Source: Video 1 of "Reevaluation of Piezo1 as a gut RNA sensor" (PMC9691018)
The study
Piezo1 is a stretch-gated ion channel. An earlier report proposed that it also senses single-stranded RNA (ssRNA). The authors test this in cultured cell lines with calcium imaging and electrical recordings.

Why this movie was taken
It is part of the first test, in wild-type Neuro-2a (N2a) mouse neuroblastoma cells, which natively express Piezo1. Cells are loaded with the dye Fluo-4 AM (greyscale, brighter when calcium rises). Single widefield view, ×10 air objective. Solutions are swapped by micropipette during filming: 10 µg/mL ssRNA40 (a synthetic 20-mer from the HIV genome), then 30 µM Yoda1 (a Piezo1 agonist, positive control), then 10 µM ionomycin (a calcium ionophore, control for maximal calcium entry). Treatment names are printed on the frames ("Ionomycin" on the last). About 5 min in total; 1 s of video is 30 s of real time, so about 3 s per distinct frame (no clock). The printed scale bar reads 50 µm, but this looks too small for the cell size and objective, so treat it with caution.

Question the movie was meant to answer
Does intracellular calcium in N2a cells change during each treatment and, if so, in which cells and how strongly?

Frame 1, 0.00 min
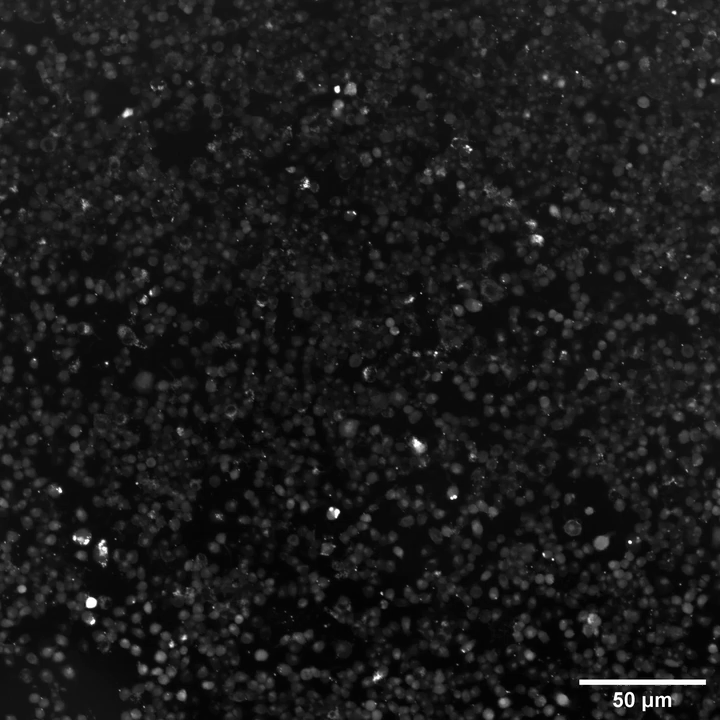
The N2a cells are at rest, holding cytosolic calcium low before any visible treatment: nearly all of this crowded, mostly rounded population is dim, and no treatment name is on the frame yet. Calcium pumps in the plasma membrane and ER normally keep the cytosol near 100 nM, against millimolar calcium outside, so any channel that opens lets calcium run in steeply. Piezo1 is one such channel, a trimer whose curved blades flatten under membrane tension and open a cation pore. The experiment asks whether ssRNA40 can open it too. Yoda1, which favours the open state, will show whether the native channels work, and ionomycin will show how bright each cell can get.

Esterases inside the cells trap Fluo-4, so resting brightness reflects dye load and cell thickness as well as calcium, and each cell must be compared with itself. The modest differences between neighbours are probably of this kind. A few cells are already intensely bright. Those filled evenly may be damaged or dying cells that have lost calcium control, or simply overloaded with dye, while the clumped, granular signal in others suggests dye caught in organelles. Such cells would be poor reporters of Piezo1. One frame cannot reveal spontaneous calcium activity.

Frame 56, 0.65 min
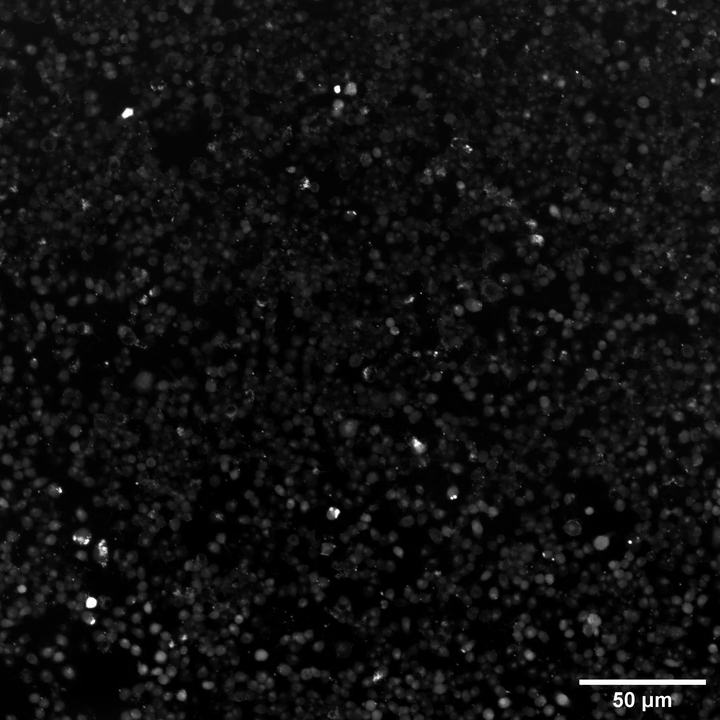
The N2a cells are still holding their calcium low. No cell in the crowd flashes, and no wave passes between neighbours over about 40 s, still with no treatment named on the frame. This answers what the first frame could not: at this sampling of a few seconds, spontaneous calcium activity is rare, so a later synchronous rise would stand out. Faster or very small transients could still be missed.

The clearest exception is one already bright cell beside the cell-free gap in the upper left, which gains at least 40% over these tens of seconds while its neighbours do not follow. A solitary rise of this length could be failing calcium control, perhaps a leaky membrane, or a slow spontaneous event in a living cell. A handful of moderately bright cells, nearly all in the lower part of the field, also creep up by about 15%. They do so before any drug is named, so some cells drift upward on their own, perhaps from slow calcium loading.

The rest of the population dims slightly, but so does the haze in the cell-free gaps. Bleaching or fading background fluorescence therefore explains this better than a coordinated fall in calcium.

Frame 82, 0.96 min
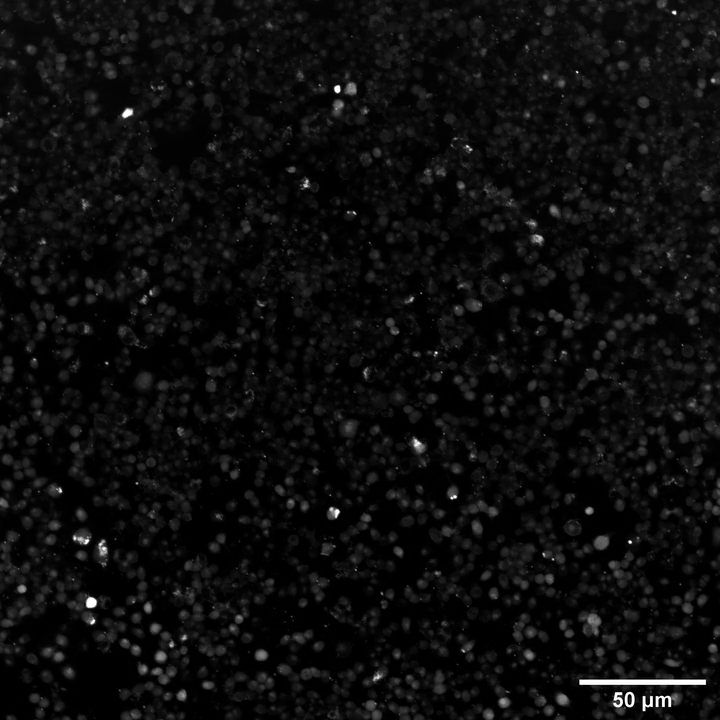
The N2a cells remain at rest as a population: over these further 20 s or so, no dim cell brightens clearly, and still no treatment is named. Calcium leak and pumping therefore appear balanced in most of them. If some Piezo1 channels open spontaneously, as they can at resting membrane tension, the cells clear that calcium without a rise visible at this magnification. Nearly a minute of quiet baseline also suggests that the imaging light alone is not driving a general response.

The solitary cell beside the upper-left gap peaks at about 0.7 min and has begun to dim, although it is still intensely bright. This modestly favours a slow calcium event that the cell is now clearing over a permanently leaky membrane. Its neighbours stay dim, so the event has not spread. A second solitary cell, small, round and isolated in the lower-right gap, now brightens by about a third. Calcium can thus rise in single cells for reasons unrelated to any added drug, and any later continuation in this cell should not be credited to one. The granular cells keep their patchy signal, as expected if their dye is held in organelles.

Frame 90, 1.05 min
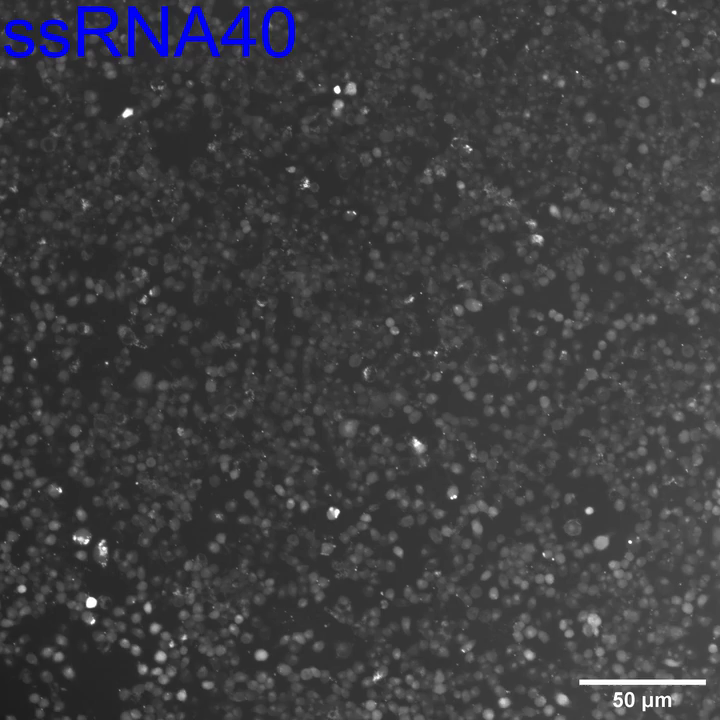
The N2a cells show no clear calcium response in the first few seconds after ssRNA40 is named. The whole field brightens by 1.05 min, but the cell-free gaps brighten about as much as the cells, most strongly toward the right side, and individual cells stand out from their surroundings no more than before. Fluo-4 reporting calcium entry would brighten the cell bodies and leave the gaps dark, so this added haze is probably stray light or fluorescence in the solution during the micropipette exchange.

Adding solution also pushes fluid over the cells, and shear can open Piezo1 in other cell types. No cluster of cells lights up here, so any mechanical effect of the addition is too weak, or too early, to see. If ssRNA40 gated Piezo1 directly, calcium should rise within seconds of the RNA arriving, but mixing may be incomplete and the haze could mask small rises. A negative verdict therefore needs later frames.

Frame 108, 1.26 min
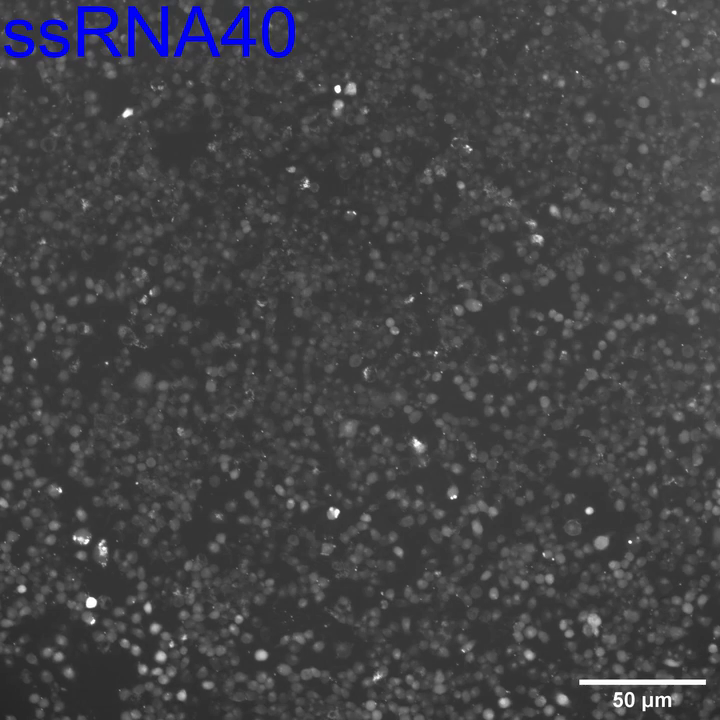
Nearly all the N2a cells still keep their calcium low about 15 s further into the ssRNA40 period, with no group responding together. The haze swells across cells and gaps alike by about 1.12 min, then recedes, most noticeably on the right, leaving the same cells about as bright relative to their surroundings. This supports the earlier reading that the haze came from the solution exchange or stray light. As it thins, a strong, sustained calcium rise hidden beneath it becomes unlikely.

The solitary bright cell beside the upper-left gap has meanwhile dimmed back to about the brightness it had when the movie began. Its event lasted about a minute and reversed, which fits calcium clearance by a living cell better than a ruptured membrane. The isolated cell in the lower-right gap continues the slow climb it began before the RNA was named.

RNA is large and highly charged and crosses membranes poorly, so any rapid gating of Piezo1 would probably have to act from outside the cell. Sustained opening should let calcium accumulate within seconds. Native Piezo1 currents in N2a cells inactivate with a time constant of about 12 ms (PMC11474052), so brief openings might be cleared unseen. The silence therefore argues against strong activation, but Yoda1 must still show that these cells can report Piezo1 opening.

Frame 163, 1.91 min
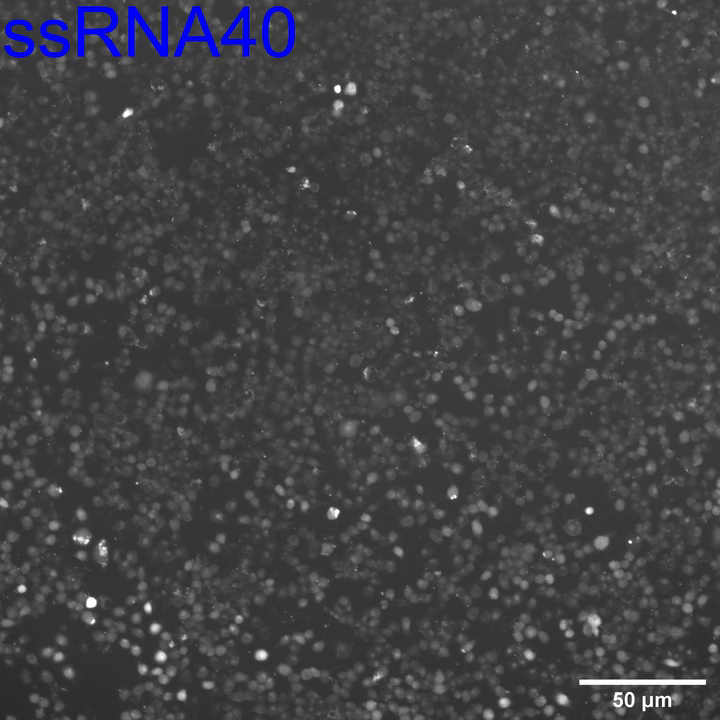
Most N2a cells still hold their calcium low after nearly a minute of ssRNA40: the typical cell is unchanged, no dim group lights up together, and no wave crosses the crowd. The remaining haze over the upper right thins slightly, and the cells there emerge no brighter than before, so it was not hiding a sustained rise.

A small minority behaves differently. Some 25 of roughly 1,500 cells, mostly already moderately bright and low in the field, including several beside the lower-left gap, gain nearly a fifth over these 40 s. They climb as a slow ramp with no step when the RNA arrived, and several of the fastest climbers were already rising before it. This looks more like slow calcium loading in cells with poor calcium control than rapid gating of a channel, but a weak contribution from RNA, fluid flow or light cannot be excluded.

The negative result therefore holds for a broad, synchronous response, although the movie does not reveal how much RNA reaches the cells. ssRNA40 is known from other work as a ligand for the endosomal receptors TLR7 and TLR8, but that signalling does not require an early calcium rise, so this silence does not test it. The solitary cell beside the upper-left gap holds steady near its starting brightness, its earlier event over.

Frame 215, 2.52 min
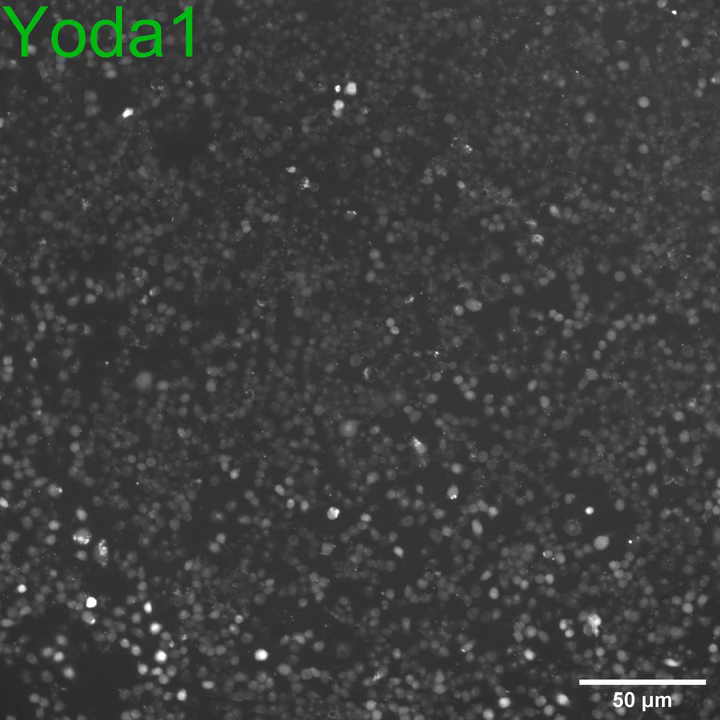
Most N2a cells keep their calcium low through the rest of the ssRNA40 period, then show no clear response in the first frame naming Yoda1. After roughly 80 s with the RNA, no group has risen together. Slight further dimming of typical cells, by about 5%, accompanies dimming of the gaps, so bleaching or clearing haze explains it better than falling calcium.

The slow climbers continue. By now about 60 of 1,500 cells, mainly in the lower half, have gained about a quarter since the RNA haze settled, and over a third of them had already brightened before RNA was named. Their ramps have no common onset. They are probably cells slowly losing calcium balance, although the pace is faster than in the baseline and this movie has no RNA-free control for it.

The lack of a Yoda1 response is not yet informative, because the label appears only within the last few seconds. Yoda1 must first mix through the bath and reach the channels. It is lipophilic, and simulations place it in the membrane part of a Piezo1 blade, about 40 Å from the pore, where it would act as a wedge that lowers the tension needed to open it (PMC6776524). If these channels work, many cells should soon brighten and stay bright. Such a response would make the RNA result meaningful; its absence would leave the test inconclusive.

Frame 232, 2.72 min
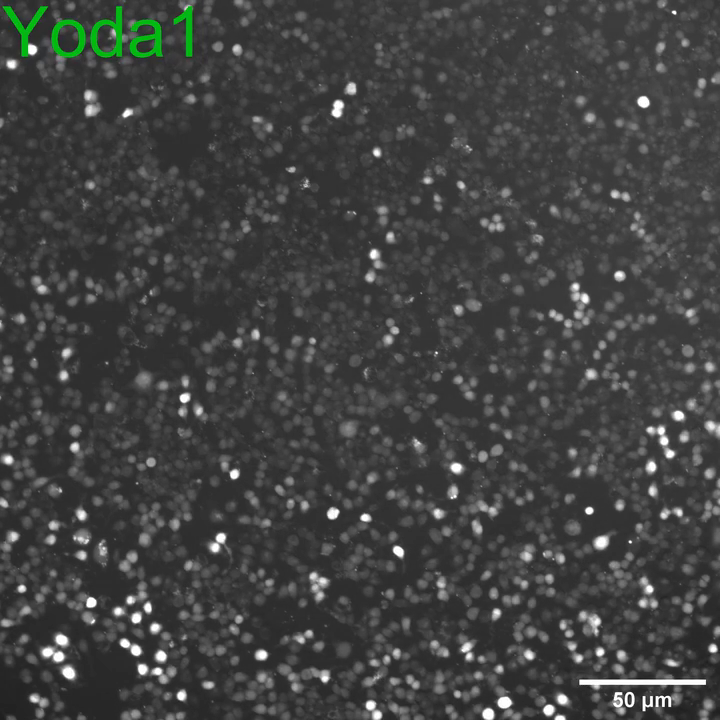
The N2a cells are now letting calcium into the cytosol. Within about 3 s of the last quiet frame, by 2.57 min, scattered cells begin to brighten together, and by 2.72 min roughly a fifth of the population has clearly risen. Almost all responders not already at the display ceiling are still climbing, so calcium has not levelled off. Gaps on the left darken as the rise begins, so this is calcium in cells, unlike the earlier haze. Yoda1 probably keeps native Piezo1 open long enough for entry to outpace the pumps. Fluid shear may help, though the ssRNA40 addition evoked no such response.

The response is uneven. Cells bordering the lower-left gap and a cluster near the right edge become intensely bright, while many in the upper centre change little. No front passes from cell to cell, so each probably responds according to its own channel number, dye load and drug exposure; ionomycin should help identify poor reporters. The granular cells barely respond, consistent with organelle-trapped dye.

This abrupt, shared onset also differs in kind from the slow, staggered ramps of a few cells in ssRNA40. At least these responders can report Piezo1 opening, so the lack of such a rise in ssRNA40 now counts against strong activation by RNA.

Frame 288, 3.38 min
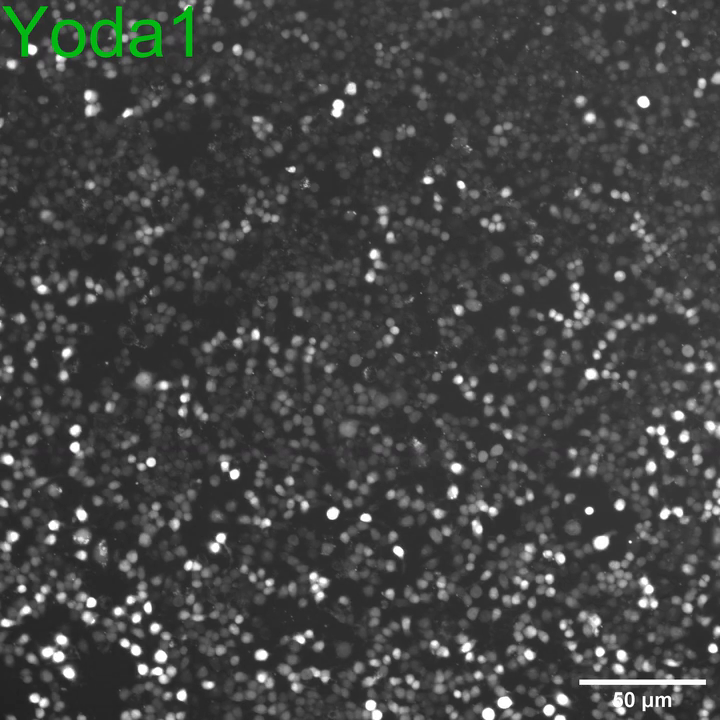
The N2a cells are still gaining calcium 50 s after Yoda1 was named. Over 40 s, about half of the cells brighten further, step by step, mainly in the lower half and along the right side, with smaller later gains. The gaps do not brighten with them. The recruits include many previously moderate cells, while early responders that were not already at the display ceiling typically almost double the rise they had shown by 2.72 min.

Late responders sit among early ones with no travelling front, suggesting cells reach threshold individually, perhaps because they have fewer channels or because Yoda1 enters their membranes slowly. Store release or voltage-gated channels opened by depolarisation could add calcium; this movie cannot separate these sources.

Nearly all early responders remain bright, implying that entry continues against the pumps, but a few, including some in the right-hand cluster above mid-height, partly dim as their neighbours rise. Extrusion or channel closure may be winning there. Much of the upper field remains weak, so uneven drug delivery or dye loading remains possible; ionomycin can test the loading.

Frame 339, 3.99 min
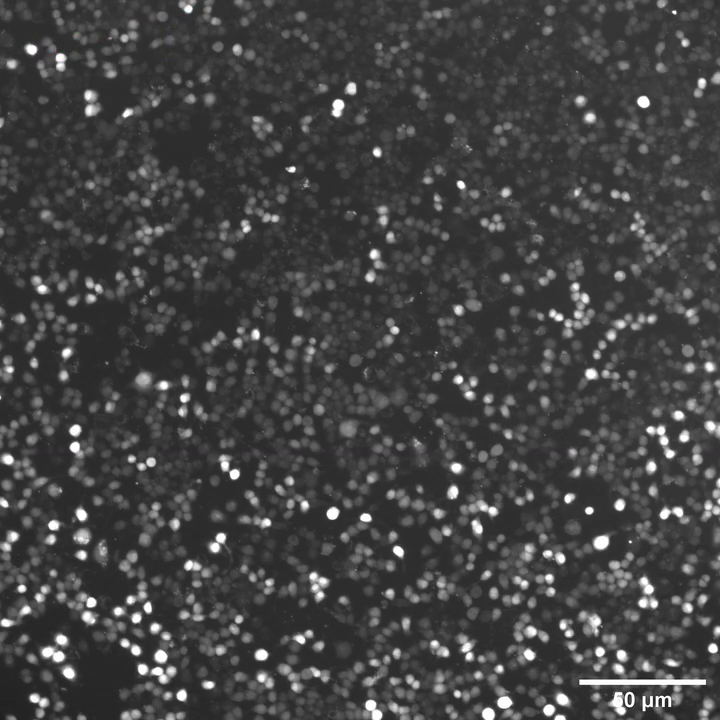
The N2a cells have now largely settled into a sustained calcium elevation. Most cells that responded to Yoda1 hold their brightness over these 36 s, so calcium entry and extrusion are probably near balance. Piezo1 alone normally inactivates within tens of milliseconds, so a plateau lasting over a minute fits channels that Yoda1 keeps opening, perhaps with store-operated entry helping. The brightest cells may be near the dye's ceiling, which would hide further change.

A few cells still switch individually. One on the upper-left edge of the lower-right gap jumps at about 3.6 to 3.7 min and stays bright while its neighbours hold steady, whereas a bright cell in the upper centre fades. This supports cell-by-cell thresholds and clearance rather than a spreading signal.

The upper field remains weak, so slow mixing alone looks less likely to explain it, but few channels or poor dye loading remain possible. The Yoda1 label has gone by 3.99 min without a matching fall in calcium, so its disappearance is not evidence of washout.

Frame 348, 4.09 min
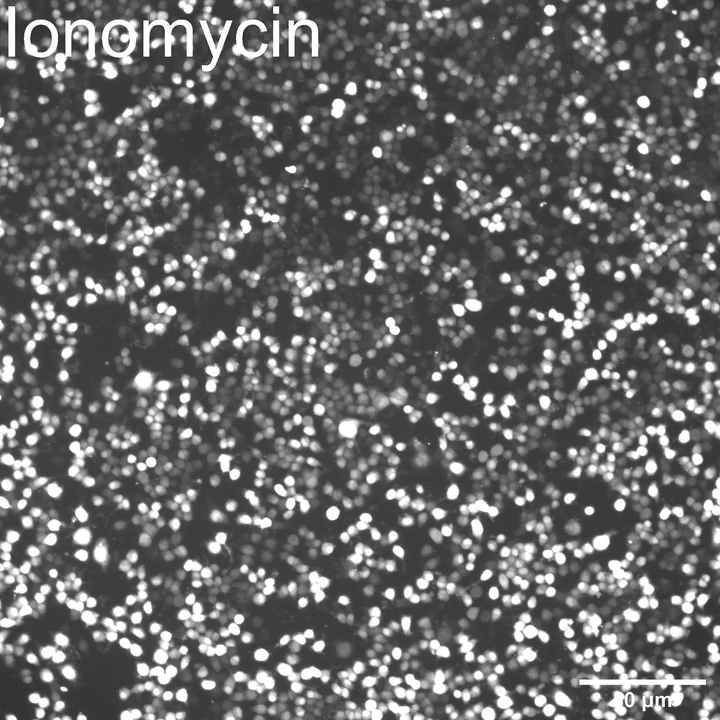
The N2a cells are now flooding with calcium through a route that needs no Piezo1. Ionomycin carries calcium across membranes in exchange for protons and can also empty the ER, which recruits store-operated entry. The rise begins by 4.03 min and is much larger by 4.09 min. It is almost simultaneous across the field; cells on the left run only slightly ahead of those on the right, as expected if the drug spreads through the bath rather than a signal passing between cells. The gaps lighten much less than the cells, probably from out-of-focus light.

Many upper-field cells that barely answered Yoda1 now brighten clearly, so they held working dye and had calcium headroom. Their weak response therefore probably reflects fewer channels or less Yoda1. Others, especially at upper right and in lower-centre patches, stay dim and may be poorly loaded or not yet at maximum. Cells already near the display ceiling cannot show further gain.

Two granular cells at lower left fill in brightly, correcting my blanket view of such cells as poor reporters: these hold responsive dye, probably cytosolic, so organelle trapping alone does not explain their weak Yoda1 response.

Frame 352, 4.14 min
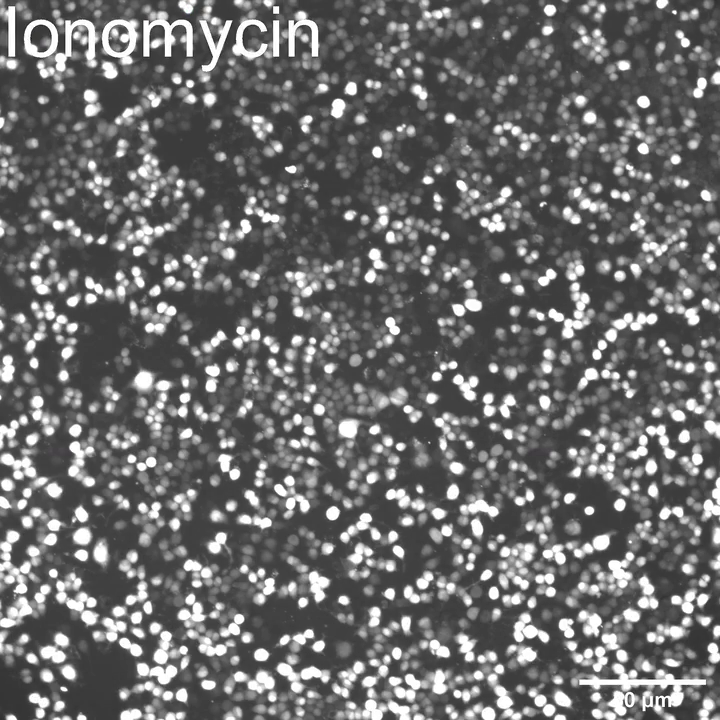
The N2a cells hold the calcium load that ionomycin has just imposed. Over these 3 s the steep rise has nearly stopped, and almost every cell keeps the brightness it had at 4.09 min. Any further gain, for example among the dim cells at upper right, is too slight to separate from flicker.

This levelling need not mean that entry and extrusion balance, as I suggested for the Yoda1 plateau. Fluo-4 binds calcium with a dissociation constant of roughly 0.35 µM, so it is nearly saturated at a few micromolar, and the cytosol could keep loading unseen. The brightest cells are also clipped by the display.

If most cells are near dye saturation, the remaining differences probably reflect dye load, cell thickness and focus more than calcium. The persistently dim upper-right cells would then be poorly loaded reporters, although slow ionomycin delivery remains possible after only a few seconds.

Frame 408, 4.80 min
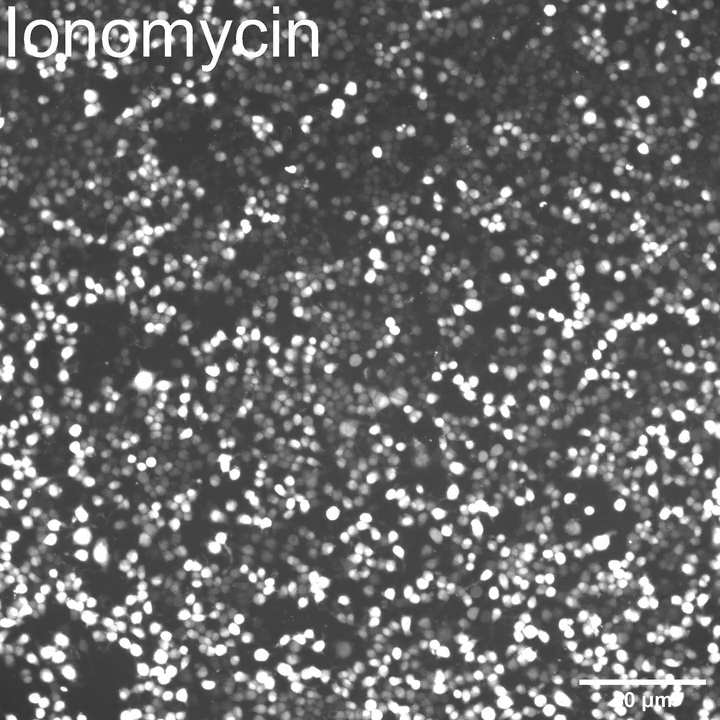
The N2a cells now diverge. Many in the upper field lose much of their ionomycin signal over 40 s, while most bright cells in the lower half stay bright. The brief levelling at 4.14 min was therefore a peak for many upper cells, not the lasting dye saturation I suggested. Their transient probably reflects ER calcium emptying and then being pumped out, or ionomycin diluting locally. Dye leak or bleaching could contribute, and display clipping could hide similar losses in the brightest cells. The dim upper-right cells gain no late signal, so slow ionomycin delivery looks less likely.

One large, intensely bright cell near the centre also declines, losing over 40% of its signal above background between about 4.35 and 4.80 min while many neighbours persist. The fall takes some 25 s and leaves the cell brighter than it was just before ionomycin. This fits calcium being cleared or re-sequestered, as in the upper cells, better than membrane rupture, which should spill dye and drop the cell below its resting brightness, although partial dye leak remains possible.

Overall, ssRNA40 evoked no shared rise, only slow ramps in a small minority that in part began before it; Yoda1 evoked a strong but uneven rise, and ionomycin recruited additional cells.

